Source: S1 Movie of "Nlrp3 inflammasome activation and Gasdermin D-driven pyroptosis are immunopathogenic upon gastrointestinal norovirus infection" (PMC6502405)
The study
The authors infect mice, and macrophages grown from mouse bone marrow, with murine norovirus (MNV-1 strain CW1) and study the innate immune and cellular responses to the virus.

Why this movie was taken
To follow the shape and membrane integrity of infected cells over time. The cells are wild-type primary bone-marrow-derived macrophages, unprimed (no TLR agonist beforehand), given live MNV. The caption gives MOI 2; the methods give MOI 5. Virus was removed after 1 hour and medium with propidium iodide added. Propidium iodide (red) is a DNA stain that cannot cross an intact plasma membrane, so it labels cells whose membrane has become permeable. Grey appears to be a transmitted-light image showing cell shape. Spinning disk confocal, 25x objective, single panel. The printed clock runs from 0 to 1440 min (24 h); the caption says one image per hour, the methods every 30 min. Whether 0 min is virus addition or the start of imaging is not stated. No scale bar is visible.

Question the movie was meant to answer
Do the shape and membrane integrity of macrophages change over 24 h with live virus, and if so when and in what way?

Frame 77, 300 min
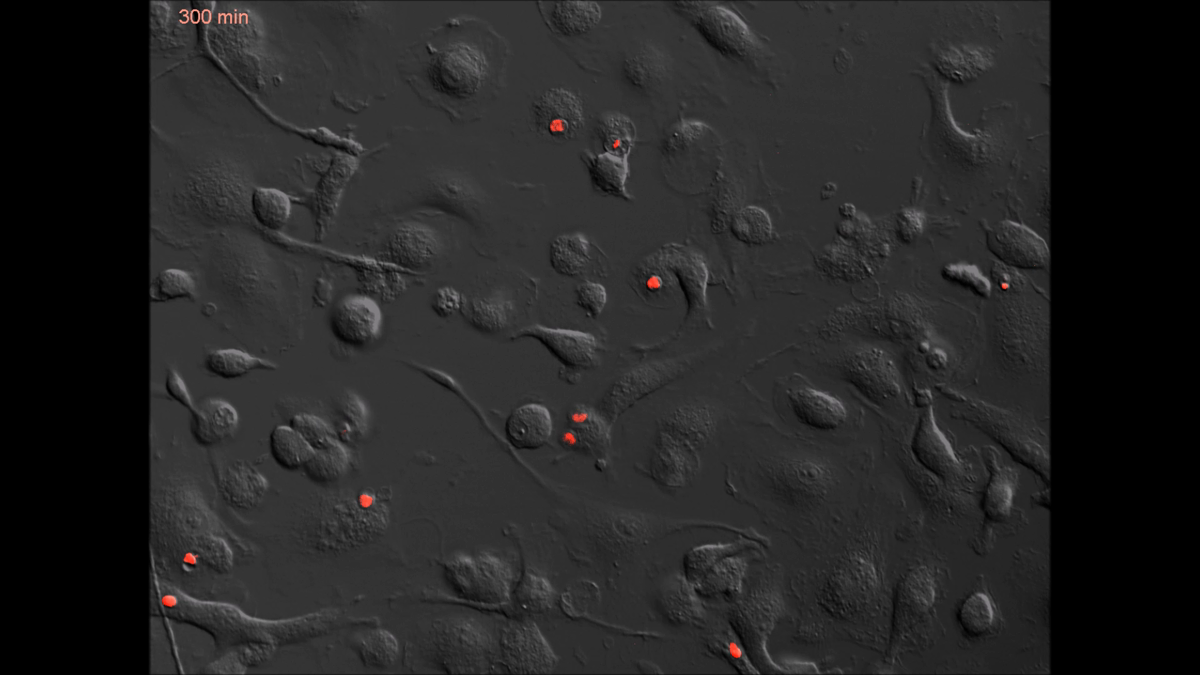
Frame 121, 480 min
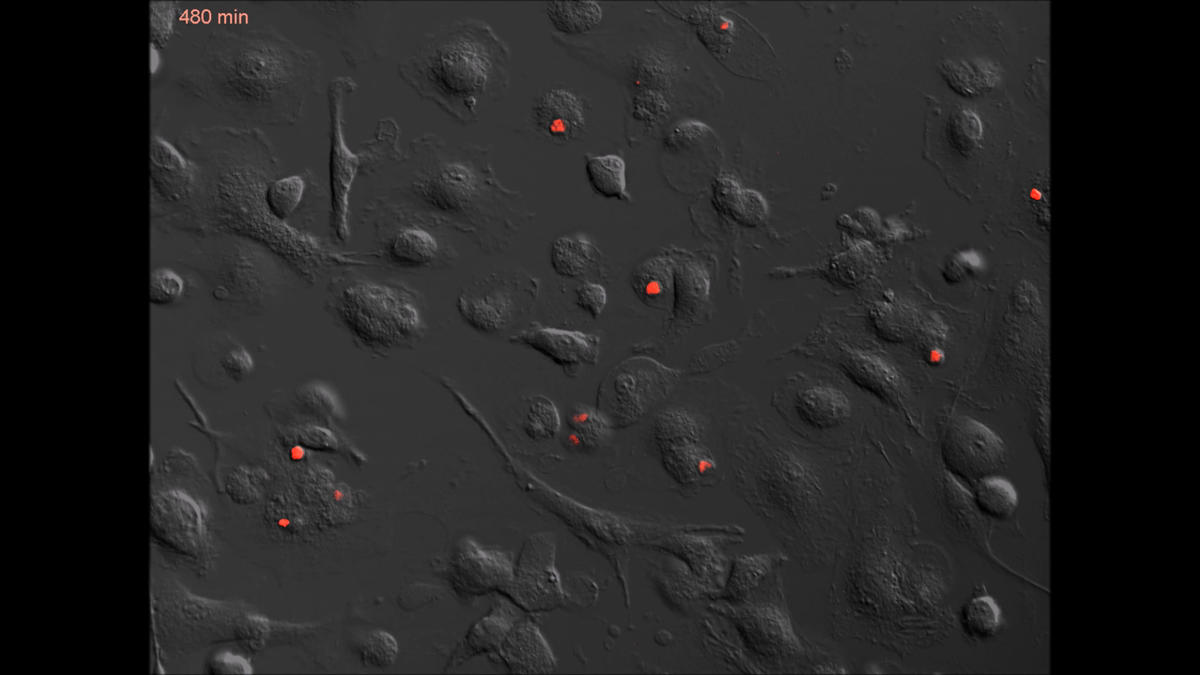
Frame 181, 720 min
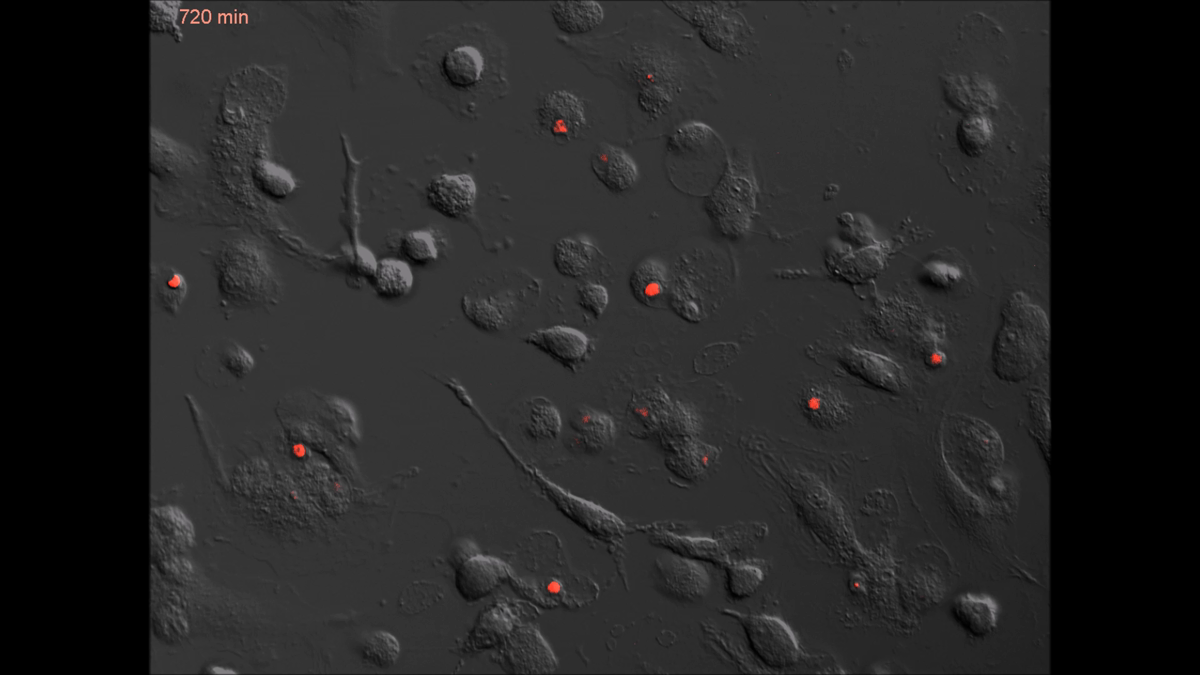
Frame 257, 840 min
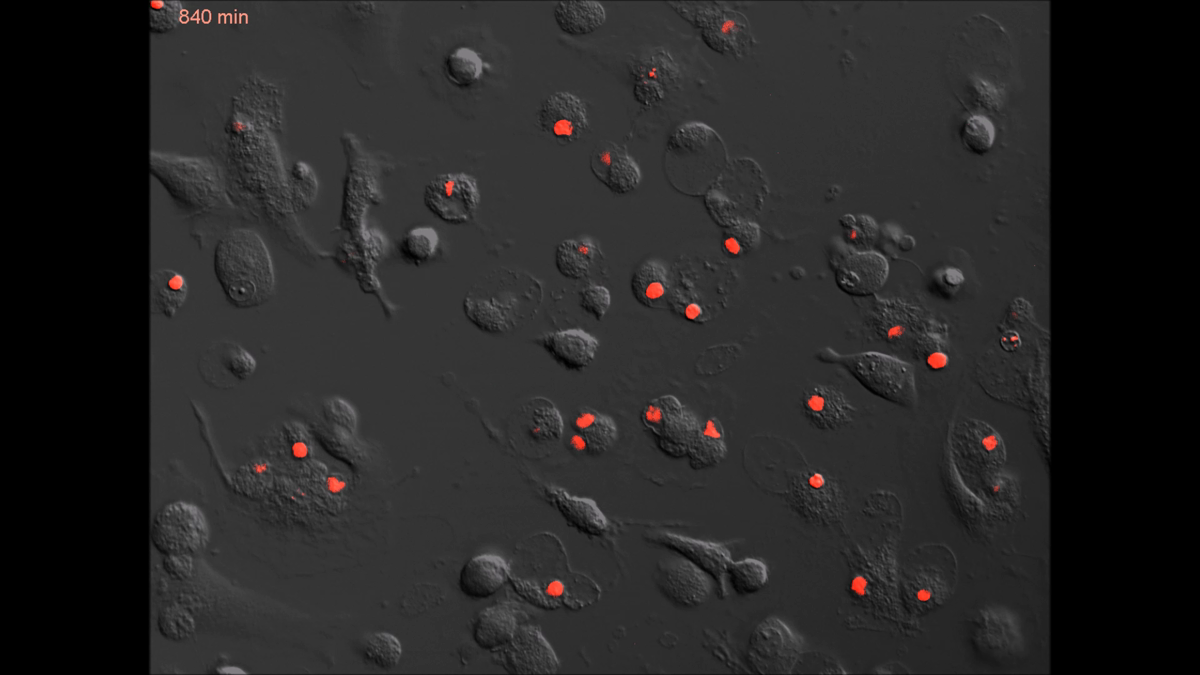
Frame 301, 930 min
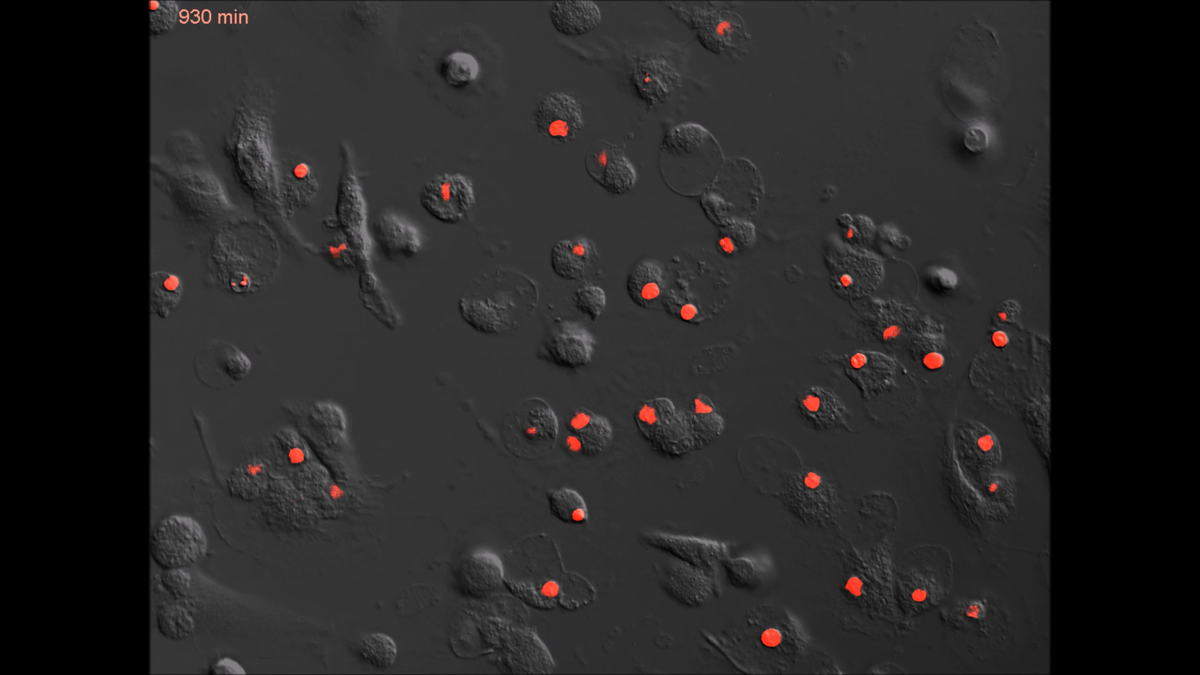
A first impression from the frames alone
A class of swollen ghosts stays free of nuclear dye, one for about 19 h with nearly constant outline. Seen: the upper-centre bubble, present at 300 min, keeps its thin envelope to 1440 min and never shows a stained nucleus. The left-edge ghost likewise stays unstained from about 480 min, and several late collapses remain unstained. Brighter dye display after 720 min revealed faint nuclei in some other ghosts but not in these. Established: a ruptured nucleated cell in propidium iodide should normally stain. Inference: these may be resealed blebs, anucleate parts of cells, corpses that have lost DNA, or cells swollen through pores too small for the dye. Constant size for hours implies osmotic equilibrium rather than continued swelling.

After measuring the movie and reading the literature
Some ballooned dead macrophages never show red dye
Eight clearly traceable virus-exposed macrophages end as pale husks without the red death stain, one keeping its balloon shape for 19 hours, but the movie's cut-off red display cannot tell whether the dye stayed out, the DNA was gone, or the signal was too faint to be drawn.

The tests that would settle this (raw red data, z-stacks, a permeant DNA dye, dextrans, an uninfected movie) cannot be run here, so cause and virus dependence stay open.

A macrophage dying by swelling lifts its membrane into a balloon, leaks, and should take propidium iodide into its nucleus. The reader saw corpses that never turn red. They are real: 8 of 9 cleanly measurable corpses show no red in any of 38 images, and the ninth shows 8 pixels once, beside about 40 stained objects at the end. Only one lasts 19 h. It was a spread macrophage, bore a clear balloon at 240 min, was a ghost by 300, and kept its size to within a few per cent. The left-edge ghost lasts 16 h and had a visible nucleus one image before collapse, so it is not an anucleate fragment. Three of the eight collapsed only after 960 min, and two are granular corpses more than balloons.

Missing red is weak evidence about membranes. The red layer is cut to zero, and displayed objects jump from 14 to 24 between two images both stamped 720 min. At 1290 min five dim nuclei gain 3- to 6.5-fold while the brightest barely change, and two followed nuclei fade almost away although their corpses remain. Dye was only 50 ng/ml. I therefore favour ordinary lytic corpses whose nuclear signal is not drawn, at about 60%.

Several results oppose this. All eight stay dark in the brightest image. A blurred body that might be an out-of-plane nucleus appears in only 3 of 8. None of 13 short-lived early nuclei clearly leaves a balloon, so early nuclear removal does not explain ghosts. The bubble's rim contrast falls at collapse but later recovers, so I withdraw contrast loss as proof of an open membrane (all). A dye-excluding balloon remains at about 20%, though published pyroptotic macrophages admit such dyes even when lysis is blocked. Constant size fits both an open and a closed shell, so osmotic equilibrium is undecided.

The source paper prints this bubble: Fig 3B matches clock 600 min by eye, is labelled 13 h, and arrows it as swollen necrosis. It does not discuss its missing dye or persistence; S7 adds dye curves without images. Lasting balloons are known with glycine or NINJ1 loss. What is left as new is narrow: eight corpses without displayed dye in one movie, a reminder that dye-positive counts may understate death.

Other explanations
1. Balloon that excludes dye (resealed bleb or pores too small): about 20%. For: zero red in 8 of 8; smooth persistent envelope; rim contrast recovers. Against: in published pyroptotic macrophages protected from lysis by glycine, propidium iodide entry was not significantly delayed and ethidium bromide was not excluded at 5 h. No permeability tracer here, so not excluded.
2. Corpse whose DNA is lost or degraded: about 15% as a separate cause. For: nuclei H and I fade in place. Against: 0 of 13 vanished bright nuclei clearly left a balloon, and no ghost of the 8 was ever red first.
3. Anucleate fragments: under 5%. Against: a nucleus was visible in the left ghost one image before collapse; the upper bubble came from a whole spread cell.
4. Duplicate frames or no real ghost: under 2%. Neighbours change and stain in the same images.
The reader's osmotic-equilibrium inference is neither supported nor refuted: constant size fits both an open and a closed shell.

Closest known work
Nearest: PMC9754625 (opened in passages): glycine or NINJ1 loss leaves lasting balloons on dead macrophages. Same: balloon form. Differs: here wild type, norovirus, no glycine; their balloons are not described as lacking nuclear dye in the passages read.
PMC5682879 (opened): death and lysis separable in pyroptotic mouse macrophages; those cells take up dye. Ours show none.
PMC6294780 (opened in passages): balloons appear with dye entry; cells timed from Sytox entry, so dye-negative corpses are not described there.
PMC6502405 (source, opened in passages): same bubble arrowed, dye status not discussed.
PMC12212872 (opened in passages): norovirus-infected BV2 cells by SYTOX flow cytometry, no single-cell ghosts.
LEFT AS NEW: only that 8 traceable corpses in a norovirus movie show no displayed dye, one for 19 h; cause unknown.

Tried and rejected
Sub-threshold red: clipped to zero, so uninformative. First left-ghost box was misplaced and replaced. Nuclear loss as the main source of ghosts: tested on 13 short-lived nuclei, 0 clearly leave a balloon; my earlier figure of about 11 is corrected to 13 of 27 tracks. Nearest-neighbour linking splits moving nuclei, so 13 is an upper bound. Rim contrast as proof of an open membrane: contrast recovers, so dropped. Blurred nuclei as a general account: 3 of 8 only. Interior texture was too noisy. Template fits before collapse discarded. Figure file not reachable from Python, so Fig 3B matched by eye. Searches for loss of nuclear stain found no match.

